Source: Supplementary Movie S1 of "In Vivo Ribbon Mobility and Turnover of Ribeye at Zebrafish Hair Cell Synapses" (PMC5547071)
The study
The authors use photobleaching in living, anaesthetised zebrafish larvae (4–6 days old) to study Ribeye, the main protein of the synaptic ribbon, a presynaptic structure in hair cells of the lateral line. The transgenic fish express Ribeye b-GFP in hair cells; their ribbons are enlarged, roughly 0.8 µm across.

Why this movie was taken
It shows examples of the half-ribbon bleaching experiment. Three ribbons are shown side by side. Grey level is Ribeye b-GFP fluorescence (488 nm confocal imaging); a 405 nm laser bleaches about half of each ribbon after the first 10 frames. Acquisition was about 4 frames/s with 88 nm original pixels; the display is enlarged. No drug treatment is stated for these examples. No clock is printed. At the end come averaged still images: Before (10 frames just before the bleach), After (10 frames just after) and one labelled Recovery (100 frames starting about 200 s after); these labels name time windows.

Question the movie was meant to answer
After half of a ribbon is bleached, does the fluorescence in either half change, and if so, how and over what time?

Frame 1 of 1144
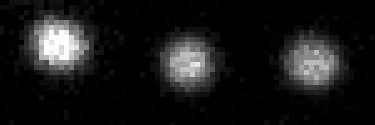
Each spot is one synaptic ribbon, a dense protein body inside a lateral-line hair cell, built largely from many copies of Ribeye. Hair cells turn hair-bundle deflection into graded depolarisation. Calcium then enters near the ribbon, and the vesicles tethered around it help sustain glutamate release onto the afferent nerve. Other work suggests that Ribeye's binding to itself holds the scaffold together, but an assembled ribbon could still exchange subunits.

The experiment probes that possibility. Bleaching destroys GFP fluorescence while presumably leaving most Ribeye in place. If molecules move within the ribbon, the bleached half should gain signal as the unbleached half loses it; if they arrive from the cytoplasm, the bleached half could regain signal without a matching loss next door. A fixed lattice would keep the boundary sharp.

Here, before the bleach, all three ribbons are whole: Ribeye b-GFP fills each compact, rounded body with no dark half, and the surrounding cytoplasm is nearly black, so most detectable Ribeye is in the ribbon, although a dilute soluble pool could go unseen. One ribbon is brighter, probably holding more tagged Ribeye or lying better in focus. Pixel-scale mottling is mostly photon noise and blur, not resolved substructure.

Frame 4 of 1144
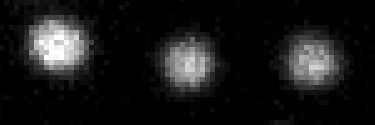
The three ribbons hold steady over this interval of just under a second, still before the bleach: each keeps its size, rounded outline and rank in brightness, and no half dims relative to the other. The bright grains inside each ribbon rearrange from one frame to the next, too fast and too randomly to be Ribeye moving through the scaffold, which supports reading them as photon noise.

This steadiness does not show that Ribeye is immobile. With every region carrying fluorescent GFP, subunits could swap places or exchange with the cytoplasm in balance and leave the signal unchanged; only bleaching one half can expose that traffic. The interval does suggest that imaging light alone causes no obvious fast fading, although the brightest ribbon's core is near display saturation, where a small loss would be hidden.

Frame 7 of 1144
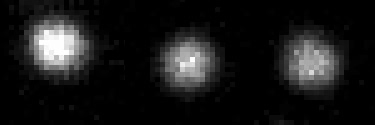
The ribbons show no lasting change over this further fraction of a second and are still whole before the bleach. The core of the brightest ribbon looks fuller and more uniformly bright than at frame 4, but its outline has not grown and the other two ribbons keep their overall brightness. A real gain would need many Ribeye b-GFP molecules to join the scaffold within about 0.75 s, from a cytoplasm that looks nearly empty. Photon noise, or the ribbon shifting slightly through the focal plane in the living larva, is a likelier cause, and with the core clipped at display white its size cannot be judged.

This sets a standard for reading what follows the bleach. A focus shift should usually brighten or dim both halves together, whereas Ribeye moving within the ribbon should raise the bleached half while lowering the other, and should persist over many frames.

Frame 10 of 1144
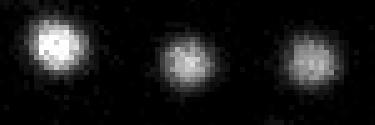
The ribbons remain whole, with no lasting change, at what should be the last frame before the bleach. The central bright grains of the middle ribbon at frame 7 have given way to a different mottling, and a darker speck now interrupts the brightest ribbon's core. Changes this brief and this small fit photon noise better than Ribeye clusters forming or dispersing, and the fuller core noted at frame 7 still has not become growth of the ribbon.

Each ribbon therefore provides its own reference: Ribeye b-GFP on both sides of a rounded scaffold, with little detectable signal in the cytoplasm around it. A one-sided loss that appears next can be assigned to the bleach. However, about two seconds of baseline cannot rule out slow Ribeye turnover, focus drift or imaging-induced fading over the following minutes, so later changes will need to be compared between the two halves.

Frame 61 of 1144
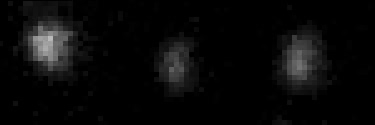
The 405 nm pulse has destroyed the GFP signal on one side of each ribbon, so the Ribeye scaffold, presumably intact, now carries a fluorescent half beside a nearly dark one. From the first frames after the bleach, the rounded bodies are narrow upright remnants whose far bleached side keeps only about 4% of its signal. The spared halves also fall, to about 70% in the brightest and third ribbons and about 48% in the middle one, probably because the bleaching light spread past the intended boundary and blurred light from the neighbouring half was lost.

No half refills rapidly, so most Ribeye b-GFP is not mixing freely within seconds. Slow filling has nonetheless begun. Within about 12 seconds the bleached half rises from roughly 11% to 15% of its starting signal in the brightest ribbon and from 10% to 14% in the third, while their spared halves lose a few percent and each ribbon's total holds. Ribeye crossing the boundary would do this. The middle ribbon has not changed yet. The brightest ribbon's shoulder at frame 61 is well above the frames just before it, so that single-frame excess is probably noise or tissue movement.

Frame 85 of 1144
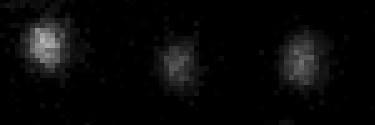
The brightest and third ribbons keep filling slowly, and the middle one may be starting. About 19 seconds after the bleach, the bleached half has reached about 17% of its starting signal in the brightest ribbon and 16% in the third, against 10–11% at first, and their spared halves have slipped to about 65%. The middle ribbon's bleached half edges up from about 7% to 8–9%. Each ribbon's total stays level, so this looks like Ribeye b-GFP passing from one half to the other. The larger shoulder on the brightest ribbon at frame 61 is gone in the next frames, so it was noise or a brief shift of the living tissue on top of this slow rise.

These steps are too small to see in single grainy frames, where each ribbon still looks one-sided. A freely diffusing protein would cross half a ribbon, about 0.4 µm, in well under a second. Most Ribeye b-GFP is therefore probably held by binding within the scaffold and released only now and then. The cytoplasm shows no visible supply.

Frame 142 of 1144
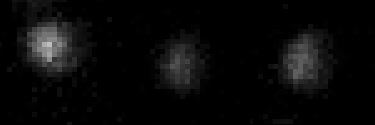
All three ribbons are now moving Ribeye b-GFP from the spared half into the bleached one. By about 33 seconds after the bleach, the bleached half has risen to about 21% of its starting signal in the brightest ribbon, 11% in the middle one and 18% in the third. The spared halves have fallen in step, to about 61%, 44% and 64%, while each ribbon's total is unchanged to within a few percent. In single frames this shows only as a slightly rounder profile reaching toward the bleached side, most easily in the brightest ribbon.

A paired gain and loss with a steady total is what exchange inside the scaffold predicts: Ribeye subunits probably unbind and rebind to neighbours, which spreads them far more slowly than free diffusion. Imaging fade would lower both halves, and supply from the cytoplasm would raise one without draining the other. Slight tilting could mimic the pattern in one ribbon, but is less likely to do so in the same direction in all three.

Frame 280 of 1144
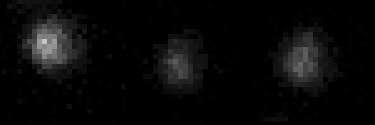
The ribbons keep exchanging Ribeye b-GFP between their halves, with no sudden step. Between about 33 and 67 seconds after the bleach, the bleached half reaches about 24% of its starting signal in the brightest ribbon, 14% in the middle one and 22% in the third, while the spared halves decline to about 59%, 41% and 61%. The brightest ribbon shows this as a dim skirt on its bleached side. The middle ribbon, too faint to judge in any one frame, follows the same course when frames are taken together.

The third ribbon's core dims because its subunits are leaving for the other half: its total does not fall, as it should if the imaging light were bleaching it appreciably.

If Ribeye crosses about 0.4 µm over a minute or more, its effective diffusion is roughly 0.001 µm²/s, far slower than a free protein, consistent with repeated unbinding and rebinding. The cytoplasm shows no visible supply, but a dilute pool could contribute.

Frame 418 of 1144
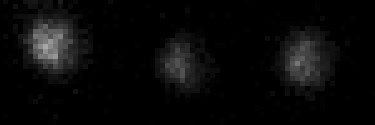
The three ribbons now diverge in pace. From about 67 to 102 seconds after the bleach, the middle and third ribbons go on transferring Ribeye b-GFP: the bleached half climbs to about 16% of its starting signal in the middle ribbon and 23% in the third, while their spared halves fall to about 39% and 57%. The brightest ribbon, which filled fastest at first, rises to about 28% early in this interval and then levels off, keeping its dim skirt. The isolated bright grain in its spared half at frame 280 was photon noise, so I would not count its disappearance as lost Ribeye.

If fluorescent subunits are crossing, dark bleached ones should be moving the other way, so the scaffold could swap molecules without changing size; the totals and outlines stay about the same. Net transfer should slow as the halves become more alike, yet the spared sides remain about twice as bright relative to their start, so mixing is incomplete.

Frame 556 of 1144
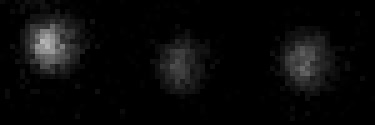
Net exchange nearly pauses in the brightest and middle ribbons. From about 102 to 137 seconds after the bleach, the bleached half stays near 27% of its starting signal in the brightest ribbon and near 16–17% in the middle one, and their spared halves do not fall. The middle ribbon's fuller, flatter look at frame 556 reflects filling that had already happened, seen through photon noise. The third ribbon may still be gaining slightly, to about 26%, but its spared half holds about 54%, so its rounded outline does not mean that the halves are balanced.

The brightest ribbon's spared half even brightens a little late in the interval. A shift of a few hundredths is within the slow wobble of the living tissue, so Ribeye has probably not re-concentrated there. Exchange between fluorescent and dark subunits could continue unseen, but a pause with the halves still unequal suggests that some subunits leave more slowly than others. Totals stay level, so fading is not masking a large transfer.

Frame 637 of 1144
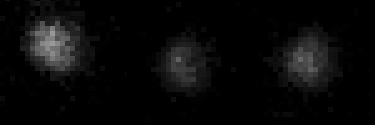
The ribbons edge a little further toward balance. From about 137 to 157 seconds after the bleach, the gap between the two halves narrows by about five percentage points in the brightest and middle ribbons, ending the pause of the previous half-minute; the third ribbon shows no clear change. In the brightest ribbon the spared half looks flatter and signal reaches further into the bleached side at the end, although single frames still vary. A change this small over 20 seconds is close to the slow wobble of the living tissue, so I would not read it as a sudden release of Ribeye.

Since the bleach, all three ribbons have changed in the same direction, toward the bleached side. Random tilt or focus drift would be less likely to do that in each, whereas subunits unbinding and rebinding across the boundary would. The spared halves have given up roughly a fifth to a quarter of the signal they kept at the bleach, while the totals have not fallen. The outlines hold, as expected if the scaffold swaps molecules without coming apart.

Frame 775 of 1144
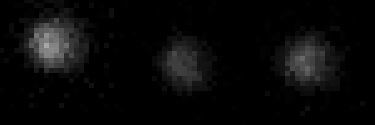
The ribbons have reached a slow phase: from about 157 to 191 seconds after the bleach, none shows a clear further shift of Ribeye b-GFP. The bleached halves hold near 31% of their starting signal in the brightest ribbon, 19% in the middle one and 28% in the third, beside spared halves near 54%, 37% and 52%. The middle ribbon's smoother look at frame 775 and the brightest ribbon's compact core are within photon noise.

Slowing is expected as exchange nears balance, because net transfer falls as the halves become alike. Yet all three ribbons keep a similar imbalance, so some Ribeye is probably held tightly or exchanges over longer times. Some bleached GFP could have recovered from a reversible dark state, a known artefact in such experiments (PMC4169462), but that would raise the total without draining the spared half. Here the spared halves have lost about a quarter of the signal left by the bleach while the totals have risen by less than about 12%. Movement between halves is therefore the main cause, with room for a small added contribution.

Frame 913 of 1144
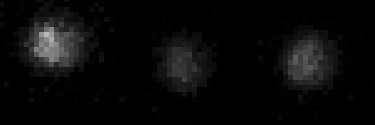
The ribbons remain in the slow phase from about 191 to 226 seconds after the bleach. The brightest ribbon's bleached half may edge up by a further one or two hundredths of its starting signal, to about 33%, and the third's to about 30%; the middle one stays near 20%. Flatter or more concentrated cores in single frames, such as the third ribbon's at frame 913, are within photon noise.

A nearly steady profile does not mean that Ribeye has stopped moving: fluorescent and dark subunits could keep swapping with little net transfer to see. But balance has not been reached, because the spared side is still clearly favoured in all three ribbons. The brightest ribbon looks most one-sided only because it is brightest; relative to its own start it is at least as well mixed as the others. Either part of the Ribeye is tightly held, or its exchange is slower than this interval can reveal. The cytoplasm shows no visible supply, and the totals do not fade.

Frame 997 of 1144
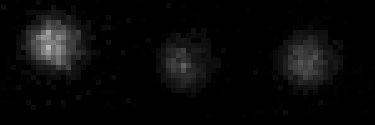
The ribbons show no new sustained redistribution of Ribeye b-GFP from about 226 to 247 seconds after the bleach. The brightest ribbon's bleached half dips slightly and its spared half rises slightly, the opposite of further mixing and no larger than its earlier wobble. The middle one's small bright core at frame 997 is probably photon noise.

The three ribbons end in strikingly similar states. Relative to its own start, each bleached half carries about 60% of the signal of its spared neighbour, although the bleach left them with quite different totals. Shared properties of the scaffold, such as a common exchange rate or a similar tightly held fraction, would explain this better than chance tilting.

Twenty seconds is short against an exchange that takes minutes, so this steadiness fits either a nearly completed mobile fraction or slow continuing exchange. The scaffold keeps its overall form throughout, so subunit swapping occurs without visible disassembly.

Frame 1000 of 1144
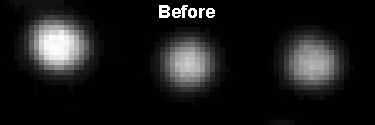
The ribbons have not recovered: the sudden brightening is the averaged reference, built from the ten frames just before the bleach, so it shows the Ribeye b-GFP distribution at the start. Each ribbon holds Ribeye as a smooth, rounded body, brightest in the middle and tapering evenly on both sides. The grainy mottling of single frames has averaged away, which supports photon noise rather than Ribeye clusters, although optical blur would hide fine structure and the brightest core is clipped.

Against this reference, the late ribbons around frame 997 carry faint signal across much of their original footprint, as expected if Ribeye spread into the bleached half. They keep only about 43%, 27% and 39% of their starting fluorescence, the first a slight overestimate because of the clipping. Their signal still leans toward the spared side by a similar amount in all three, about 70 nm. Mixing was therefore probably incomplete; drift in the living larva could cause a shift this small in one ribbon, but is unlikely to give the same lean in each.

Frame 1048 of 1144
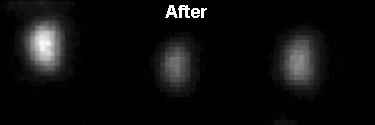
The ribbons have not lost Ribeye again: this averaged reference, from the ten frames just after the bleach, shows where fluorescent Ribeye b-GFP remained before slow exchange had moved much of it. Each rounded body has become an upright oval of nearly its original height, peaking in the spared half with almost no signal at the far bleached edge. This one-sidedness survives averaging over about 2.5 seconds, so most Ribeye is held in the scaffold rather than mixing freely.

The image is shown with its brightness raised about 1.4-fold over the live frames, so its near-white core does not mean that the brightest ribbon was spared. On the live scale the peaks fell to at most 63% of their starting value in the brightest ribbon, 39% in the middle one and 53% in the third. At the outer flank of the spared side, the brightest and third ribbons kept nearly all their signal, but the middle one only about 60%. The bleach therefore probably reached further across that ribbon.

A soft margin already borders each bleached side, as optical blur would produce, so only later signal beyond it can count as exchange.

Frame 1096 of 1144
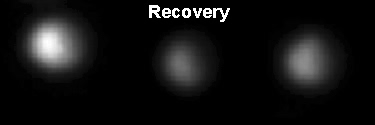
By about 200 to 225 seconds after the bleach, the ribbons have moved Ribeye b-GFP into their bleached sides, but only partly. Each upright oval has become nearly round, with the bleached edge reaching roughly 0.2–0.3 µm beyond the after-bleach margin. The bleached halves have risen from about 11%, 7% and 10% of their starting signal to 32%, 20% and 29%.

The spared halves have lost signal in every ribbon. This average is brightened about 1.2-fold more than the previous one, which hides the loss; on the live scale the spared halves are down by about a quarter and the profile peaks by about 16%. That loss accounts for roughly two-thirds to nine-tenths of the gain next door, and the totals rise by only about 4–11%. Ribeye subunits slowly unbinding and rebinding across the scaffold would produce this pairing. Cytoplasmic supply, reversible GFP dark states or a small focus change could provide the remainder.

All three peaks still lie in the spared half. Mixing is incomplete, through slow exchange, a tightly held fraction, or both.

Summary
Lateral-line hair cells build each synaptic ribbon from many copies of Ribeye, which helps hold vesicles near the sites of calcium entry. In the first 2.5 s, Ribeye b-GFP filled three whole, rounded ribbons with almost no visible signal in the cytoplasm. The bleach then removed most fluorescence from one side of each. No half refilled within seconds, so most Ribeye was not mixing freely; a freely diffusing protein would have crossed half a ribbon in under a second. Slow filling was nevertheless measurable by about 10 s in the brightest and third ribbons and by about 20–30 s in the middle one. In all three the bleached half gained while the spared half lost, with time constants of about 60–90 s, and change was slight after about 160 s. The totals did not fall. At the end each bleached half carried about 60% of the signal of its neighbour, relative to their starting levels. Ribeye subunits probably unbind and rebind slowly within a scaffold that keeps its overall form, with an effective diffusion near 0.001 µm²/s, though some may be tightly held.

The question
Yes, both halves change. From just after the bleach to about 200–225 s, the bleached halves rise from about 11%, 7% and 10% of their starting signal to 32%, 20% and 29% (brightest, middle and third ribbon). The spared halves fall over the same time from about 70%, 48% and 71% to 54%, 36% and 51%. The live frames are the fair evidence: the After and Recovery averages (frames 1048 and 1096) are brightened about 1.4- and 1.7-fold, which hides the spared-half loss. That loss covers roughly two-thirds to nine-tenths of the gain, so the movie supports exchange between halves as the main cause. The remainder, a 4–11% rise in the totals, could come from cytoplasmic supply, focus drift or GFP recovering from a dark state. A modest imaging fade balanced by fresh supply, or a correction made before display, cannot be excluded.

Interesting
First, the imbalance outlasts four minutes and ends almost the same in three ribbons that began with different bleaches. Part of the Ribeye may be tightly bound, or a slower exchange may follow the first. I am fairly sure of the asymmetry but unsure of its cause. Recording for 30 minutes or more with sparse imaging would show whether it disappears.

Second, the ribbons seem to exchange subunits without visibly shrinking or breaking up, so the scaffold could renew itself while staying in service. I am moderately sure, since blur hides small changes. Photoconverting half a ribbon would follow both populations, and bleaching a whole ribbon would measure supply from the cytoplasm. Repeating the bleach in fixed tissue would test for reversible dark states.

Third, the middle ribbon's spared half lost more signal at the bleach than the others: even its outer flank kept only about 60%, where the other two kept nearly all. Bleach placement is the likeliest reason; very fast mixing during the pulse is less likely, since the middle ribbon mixes no faster afterwards. I am fairly sure of the difference. Shifting the bleach boundary in living and fixed ribbons would separate these.

